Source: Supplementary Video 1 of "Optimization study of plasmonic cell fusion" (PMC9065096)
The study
The authors attach gold nanoparticles to the membranes of cultured cancer cells, irradiate the culture with resonant femtosecond laser pulses, and test how particle dose, pulse fluence and culture handling change the response of the cells.

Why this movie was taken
To follow one culture over time under a single set of conditions. Human MDA-MB-468 breast adenocarcinoma cells, a fully confluent monolayer on glass, were incubated for 3 h with 20 nm anti-EGFR gold nanospheres (15 × 10^10 per ml), washed, then given 15 pulses of 25 mJ/cm2 (45 fs, 1 kHz, 550 nm). Single-panel phase contrast, 10x objective, no fluorescent marker. Cell boundaries appear as bright curves; before irradiation, smaller bright circles are dead or detached cells. The first frame is labelled "Before" (irradiation); later labels are a clock, apparently h:min after irradiation, ending at 21:00. Images were captured every 5 min for 10 h, then every 15 min; the movie has only 49 frames, so its frame spacing is uncertain. No scale bar; cells average about 10 µm across before irradiation.

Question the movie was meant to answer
What happens to the cells and the monolayer after irradiation, and when?

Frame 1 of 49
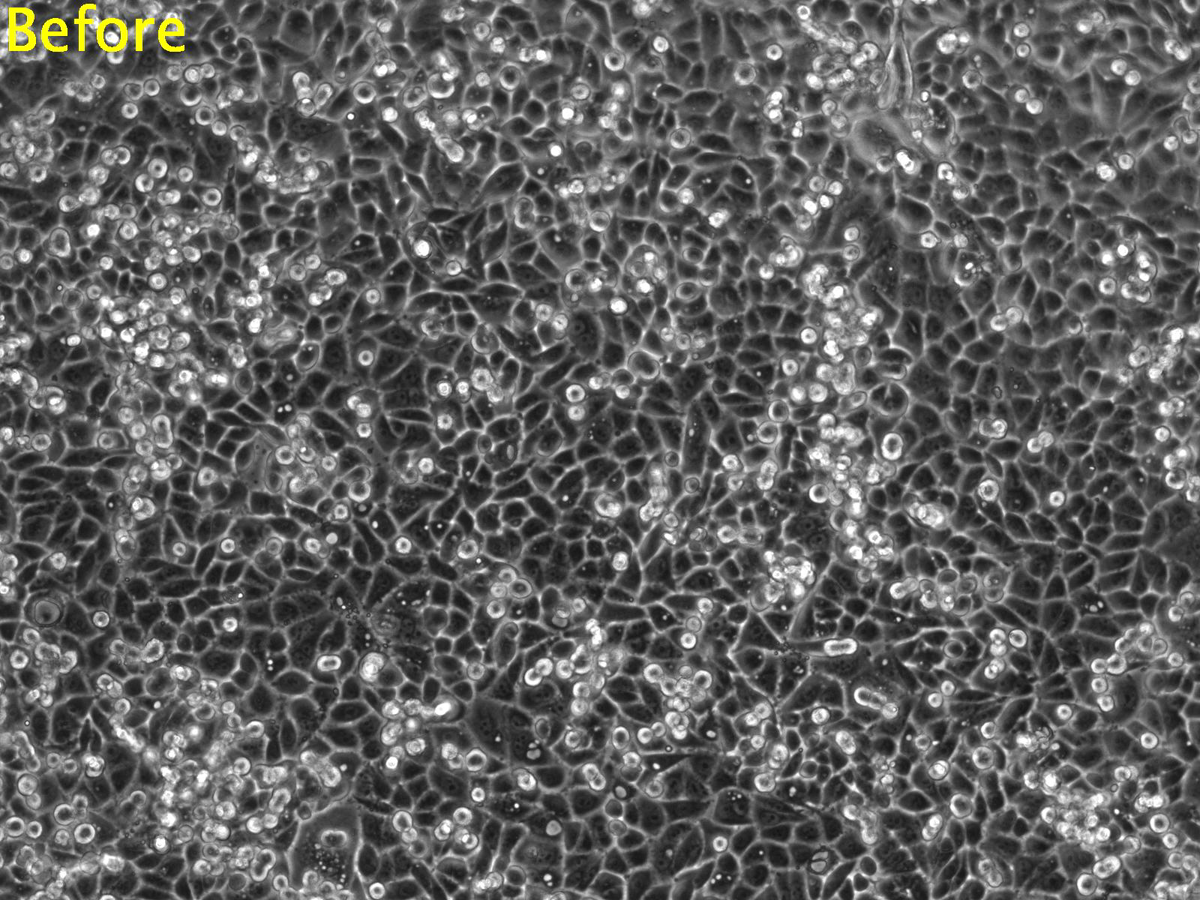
The system is a confluent sheet of MDA-MB-468 breast carcinoma cells, a line known from other work to carry very high levels of EGFR. Each cell spreads on the glass until neighbours stop it, so the flattened cells tile the surface as polygons with membranes closely apposed. The anti-EGFR gold nanospheres should therefore decorate the plasma membranes densely, although some have probably been endocytosed during the 3 h incubation; at 20 nm they cannot be resolved here.

The experiment asks what happens when femtosecond pulses, tuned to the particles' plasmon resonance, disrupt membranes locally. In other systems such damage opens transient pores: cells may reseal, lose ion and volume control and die, or, where two perforated membranes touch, fuse.

Before irradiation the sheet is intact. Cells are thin and phase-dark, many with discernible nuclei and nucleoli, and continuous bright borders separate them with almost no bare glass. Sizes already vary, with a few cells much larger than their neighbours, a baseline to remember if large cells appear later. The many refractile round bodies lying over the sheet, often clustered, are mostly dead or detached cells shed from this crowded culture; a few, especially the elongated or paired ones, could be rounded mitotic cells.

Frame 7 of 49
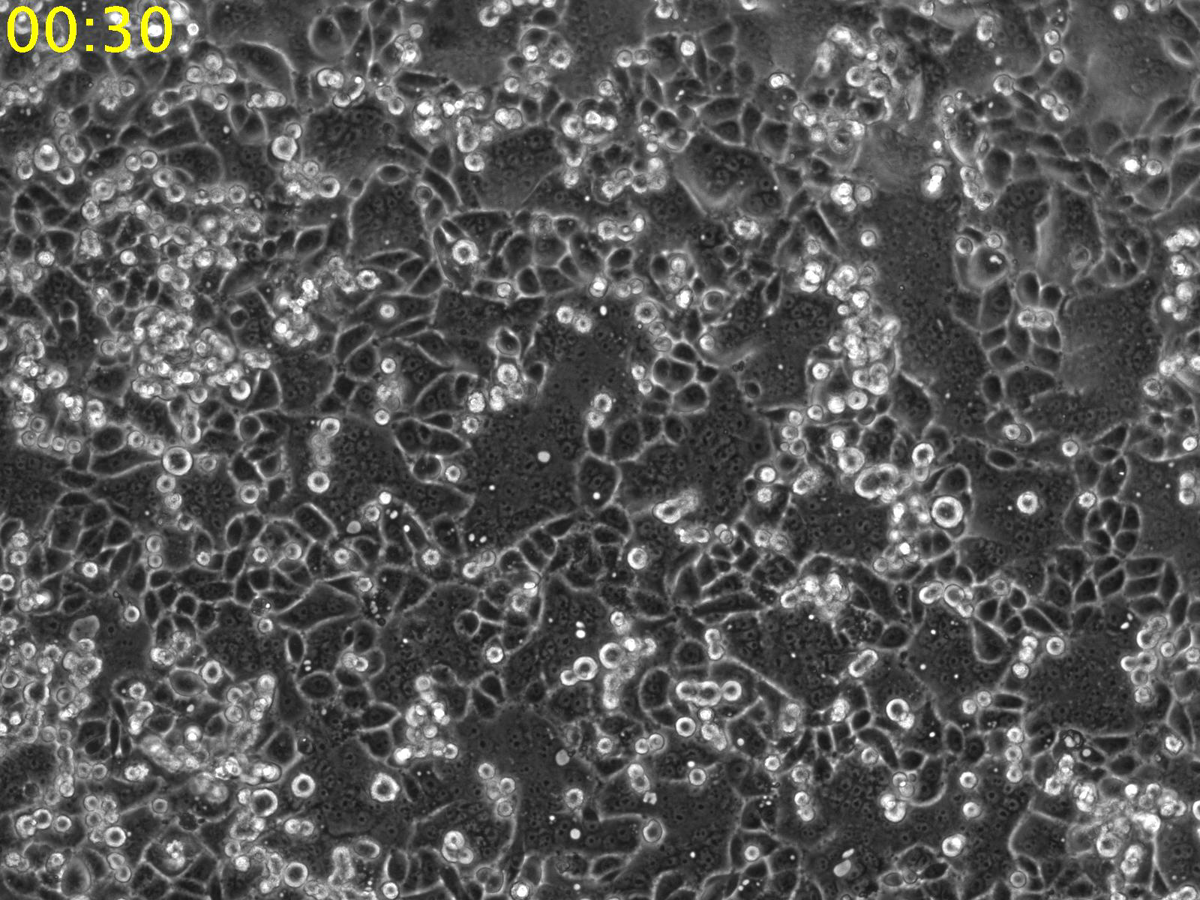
Neighbouring cells have merged into large multinucleate syncytia. At 0:10 the sheet still has its full mosaic of borders; by 0:30 many borders are gone, leaving smooth patches that each cover the area of many former cells. Bare glass from detachment is unlikely, because these patches are studded with small dark spots, probably nuclei and nucleoli, scattered through what looks like shared cytoplasm. Flattening could also weaken border contrast, and without a dye cytoplasmic mixing remains an inference.

The pulses probably perforated apposed, particle-bearing membranes within moments, and some joined into fusion pores too small to see. The delay would then be the time these pores took to widen as the intervening membranes and cortical actin were dismantled.

Fusion is patchy: islands of separate cells persist between syncytia, perhaps because particle load or membrane contact varied. Most round bodies still sit over the sheet, with a few larger refractile spheres now among them, possibly swollen damaged cells, but there is no mass detachment.

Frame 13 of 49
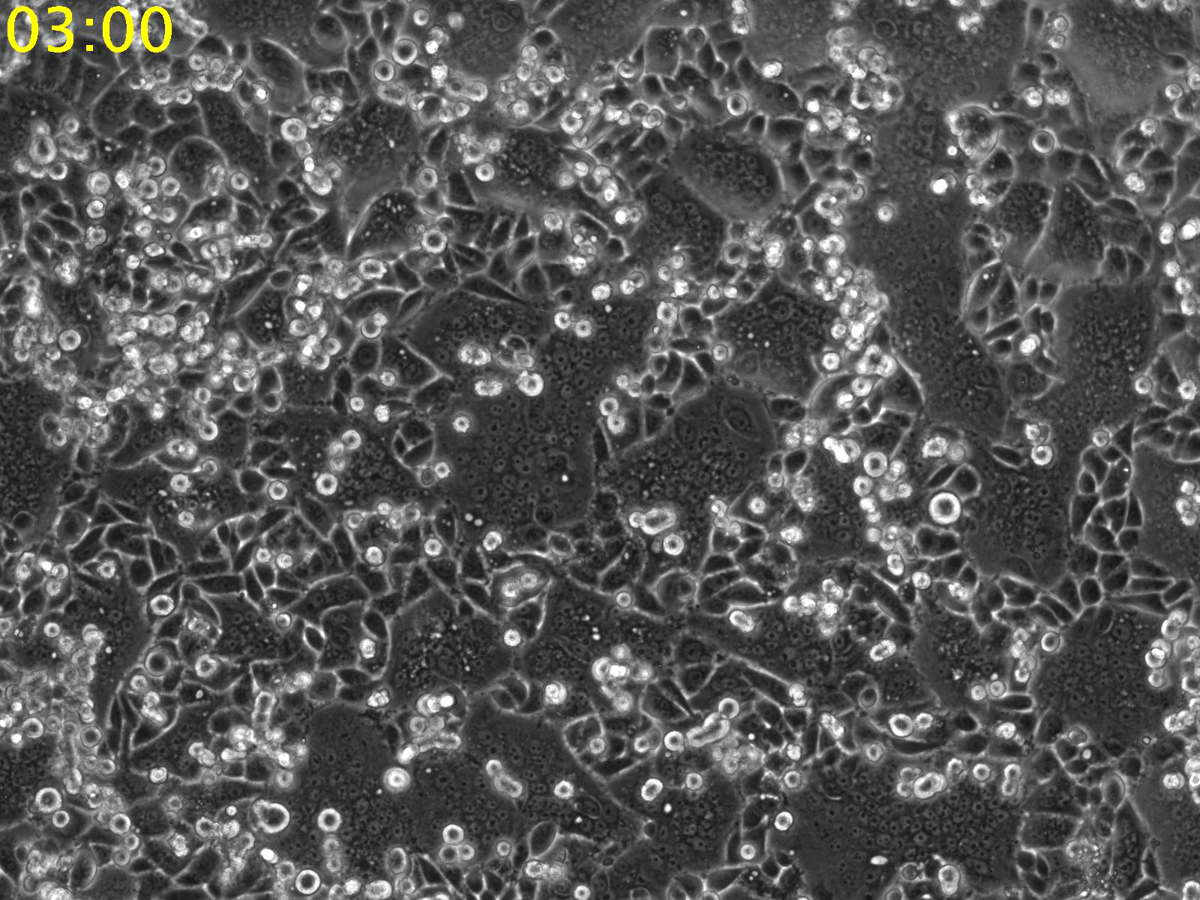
The syncytia survive and consolidate, while new fusion slows. The abrupt loss of borders was largely over by 0:30; very smooth cytoplasm then rises only from about 10 to 14% of the field, and over the next 2.5 h the merged cells mainly remodel their outlines into broad, smooth-edged sheets. A few seem to join late: a faint border between the large syncytium next to the long one and its lower neighbour, still visible at 1:30, is gone by 3:00, and the left central syncytium takes in a smaller smooth patch as the cells between them dwindle to a small knot. Late widening of fusion pores could explain this, but so could intervening cells being pushed aside.

The unfused cells now form narrower, angular bands, many of them wedge-shaped or elongated, probably squeezed as syncytia spread, with cortical tension smoothing the boundary between them. Dark spots, probably nuclei and nucleoli, remain spread through most syncytia, but in several they and new bright granules already crowd inward, leaving smoother margins, so transport toward the centre has probably begun. The granules may be vesicles from membrane repair or stress. The round bodies shift and their clusters loosen, without mass detachment, so the pulses have not killed the sheet outright.

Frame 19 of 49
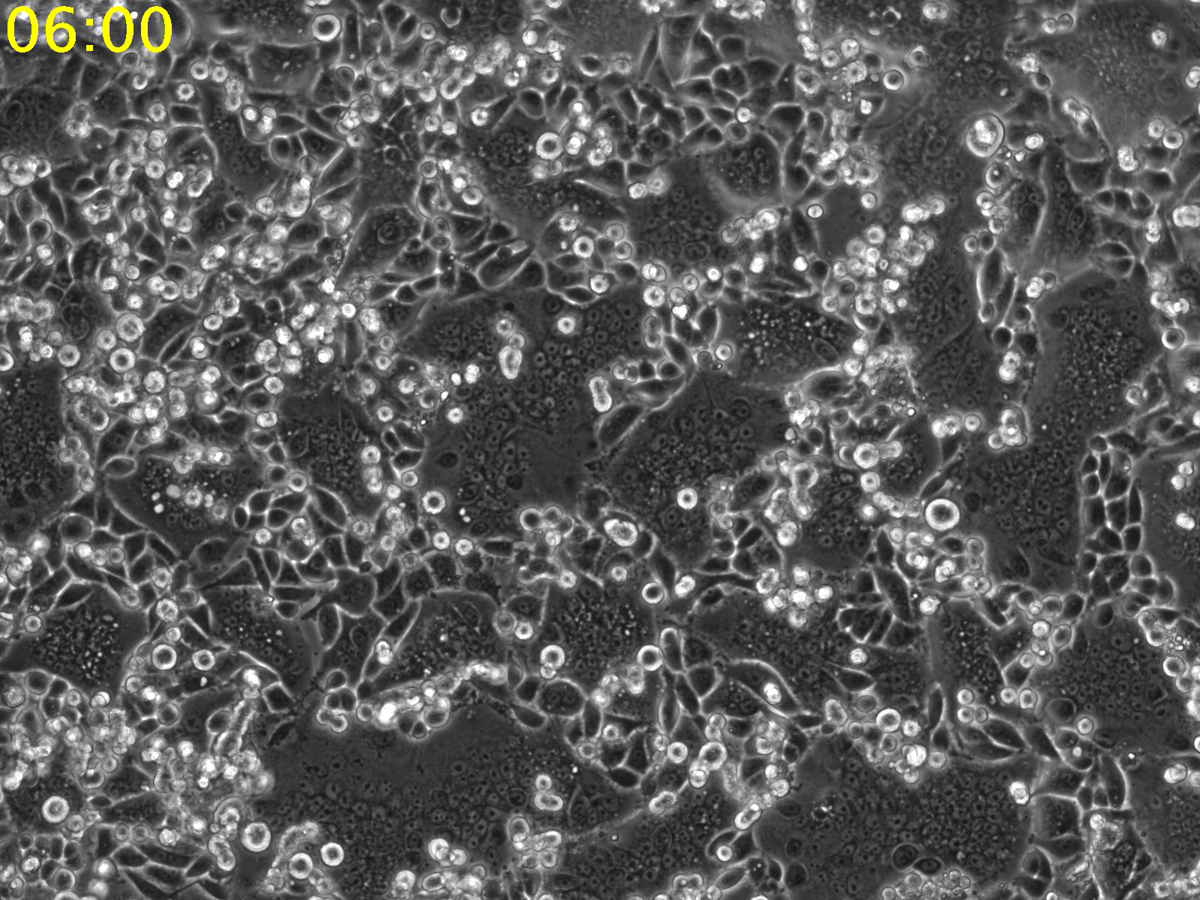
The syncytia are now reorganising internally as single large cells. Dark round spots, probably nuclei, and bright granules crowd toward the middle of several of them, leaving smoother, organelle-poor margins. This is clearest in the large syncytium beside the ladder-like strip of unfused cells and in the central one, where the spots lie mostly to one side. The earlier scattering of nuclei is therefore giving way to clustering. In other syncytia, microtubules and dynein gather nuclei while actin extends a thin lamella at the edge; that probably happens here too, though neither is labelled.

One syncytium near the lower margin broadens gradually as two smooth lobes become a single sheet, and cells and round bodies collect along its upper edge. Spreading under or against its neighbours could explain this as well as late fusion.

Many unfused cells keep distinct borders, so fusion is not propagating freely. Some look narrower and more refractile, and small smooth gaps open among them, possibly bare glass or thin lamellae. Round bodies remain abundant, but the syncytia have neither ruptured nor detached en masse.

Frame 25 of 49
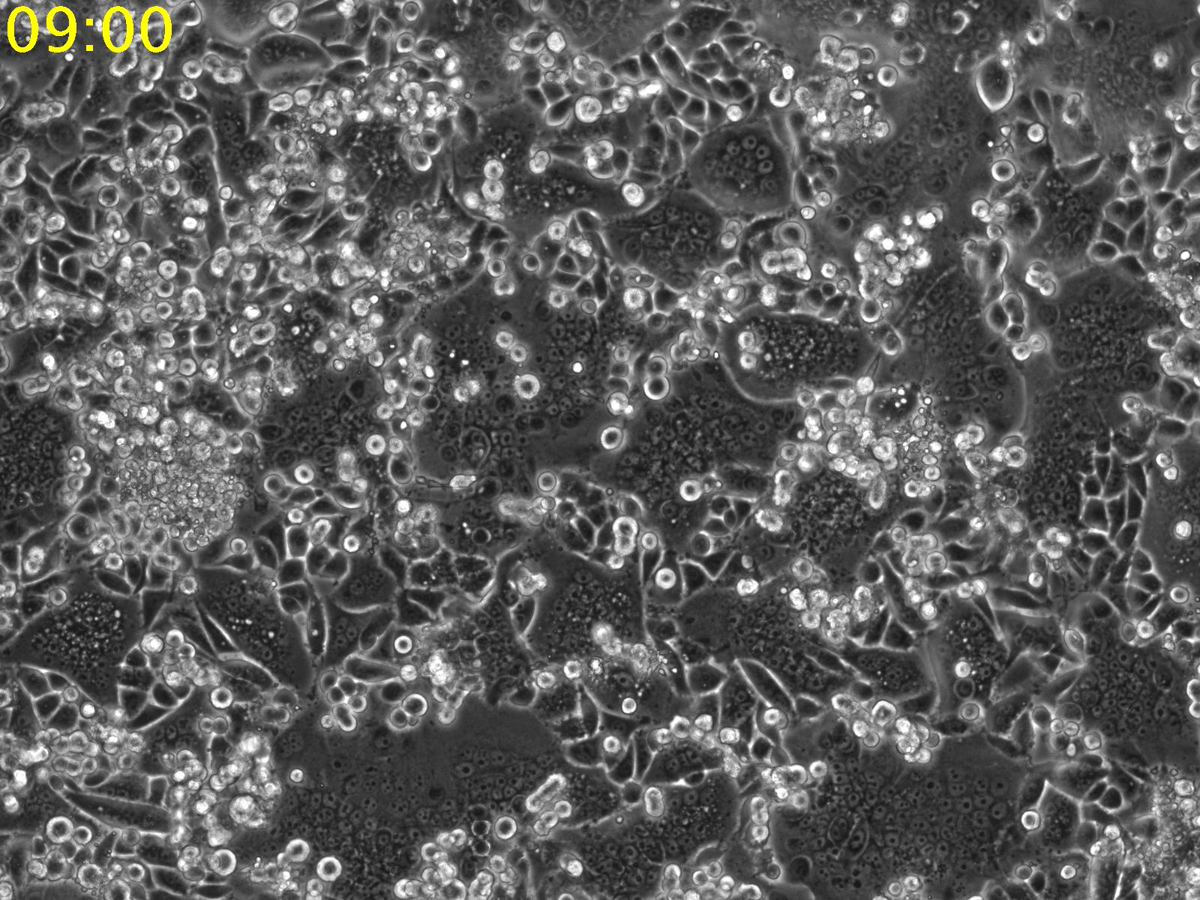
Some syncytia are now starting to die, hours after fusion. The clearest is the one on the side richest in round bodies: it stays flat and dark, with its granules, through 8:30, then by 9:00 has become a refractile mass of small granules and blebs. Such a sudden change in place fits whole-cell collapse better than debris drifting over it. Nuclei sharing one cytoplasm would share calcium overload, ATP loss or caspase activation, so one failure could kill the whole unit at once. Blebbing suggests apoptosis, but lysis is possible, and no death marker was used.

The large syncytium beside the ladder-like strip begins differently. Its lower lobe, flat and full of nuclei at 8:30, has partly withdrawn by 9:00, leaving streaks, debris and elongated cells, while the rest is still flat. Adhesion may therefore be failing at one end first. A small granular cluster beside the long syncytium may be another collapse.

Most other syncytia persist. A few have denser, centrally gathered contents and bright curved rims, perhaps from cortical contraction, which could precede collapse. Between the two central syncytia, the elongated unfused cells have largely disappeared and the syncytia lie closer together, consistent with displacement, detachment or late fusion.

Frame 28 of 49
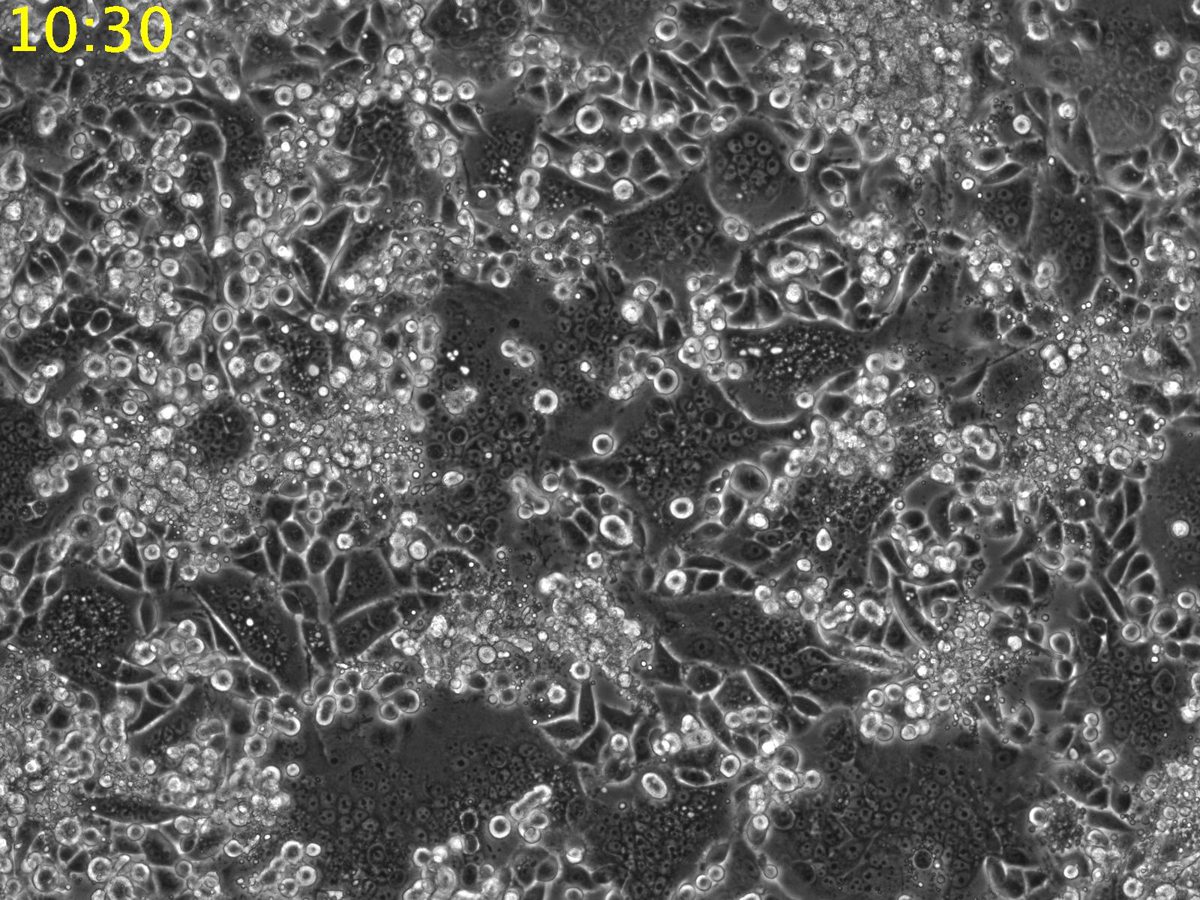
Syncytial death is now spreading through the culture, usually one unit at a time. The large syncytium beside the ladder-like strip, already pulled back at its lower lobe by 9:00, contracts by 9:30 into a compact mass of refractile granules and blebs, and over the next hour its fragments loosen and scatter. Others follow: one above the broad lower syncytium by 9:30, one next to the first casualty by 10:00 and a second above the broad lower one by 10:30. The biggest loss is the long syncytium, still flat at 10:00; by 10:30 a granular mass stands over its upper half and its lower half is nearly bare glass crossed by a few thin cells, so it has probably detached and contracted toward one end. Staggered collapse suggests that each shared cytoplasm reaches its own failure point, perhaps set by its damage load or number of nuclei, although signals from dying neighbours could contribute.

The unfused cells of the strip survive and broaden toward the vacated space as soon as that syncytium retracts. This supports the idea that syncytia had been squeezing them, and it probably reflects lamellipodial spreading onto freed glass. Several syncytia, including the broad lower pair and the small rounded one with its visible cluster of nuclei, remain flat, so fusion does not dictate a common time of death.

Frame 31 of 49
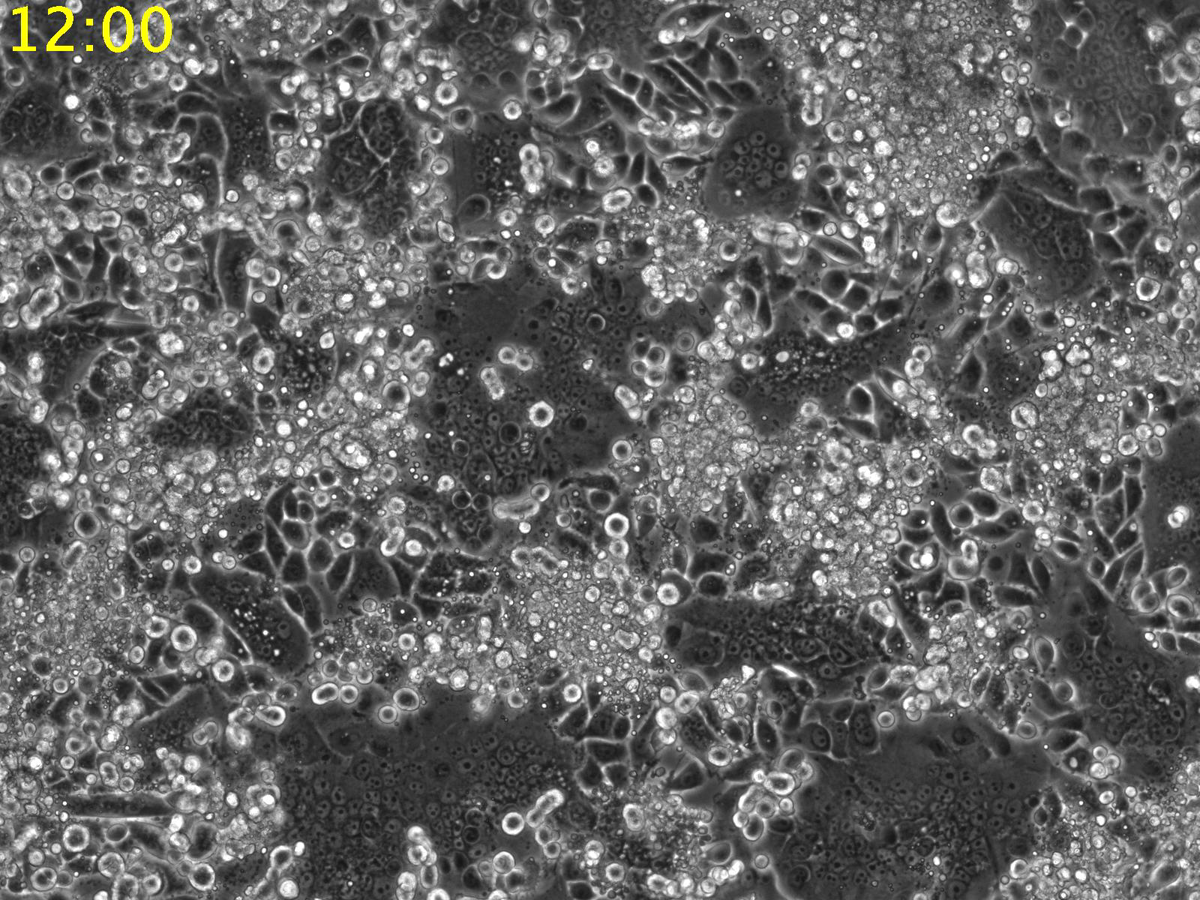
Syncytial death continues unit by unit, and each collapse fits within one 30-min interval. The granular syncytium below the curved-rim one is flat at 10:30 and a blebbed, refractile mass by 11:00. The syncytium near the lower-left margin follows by 11:30. Two more, the right-hand central one and the one beside the small rounded syncytium, are still flat at 11:30 and have broken up by 12:00.

The left-hand central syncytium survives with an intact edge while its partner dies against it. They had therefore probably kept separate cytoplasms, which argues against the late fusion considered earlier. It also suggests that the lethal change stops at a plasma membrane, although two adjacent deaths together leave room for local signals.

The curved-rim syncytium survives too, and loses its bright rim as that neighbour collapses. The rim was thus more likely a raised contact edge than contraction before death. Many unfused cells and the broad lower pair persist.

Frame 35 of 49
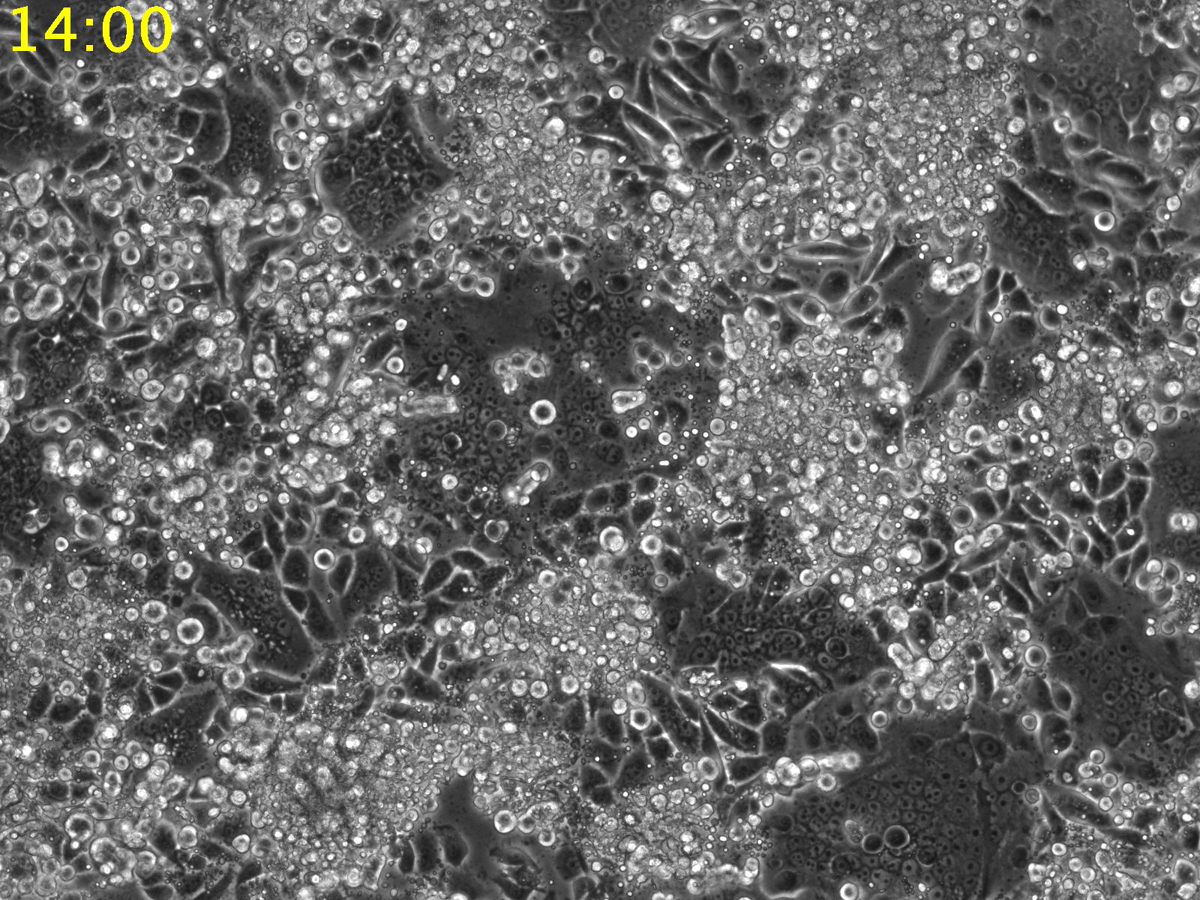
Syncytial death now reaches the broad lower pair, and its left-hand member is caught partway through. Its cytoplasm is still flat at 13:00. By 13:30 it has turned coarse and granular across nearly the whole unit, and by 14:00 it has fragmented into refractile blebs. The unit therefore seems to change throughout its shared cytoplasm before it breaks up, which fits a common failure of energy supply, ion control or caspase restraint better than a wound spreading slowly from one edge. A smooth wedge persists at its lower edge, probably a separate cell or small syncytium protected by its own membrane.

Other units fail around it. The small rounded syncytium and one near the lower margin are lost by 12:30. The formerly curved-rim syncytium has shrunk and become densely granular by 13:00 and is a mass of blebs by 13:30, about 1.5 h after its neighbour died, so bordering a dead syncytium did not kill it at once. Two in the upper part of the field break up by 13:00 and 13:30. The right-hand member of the pair and the left central syncytium remain flat.

Many unfused cells persist. Some beside the debris elongate and extend thin, smooth margins, probably lamellipodia spreading onto vacated glass.

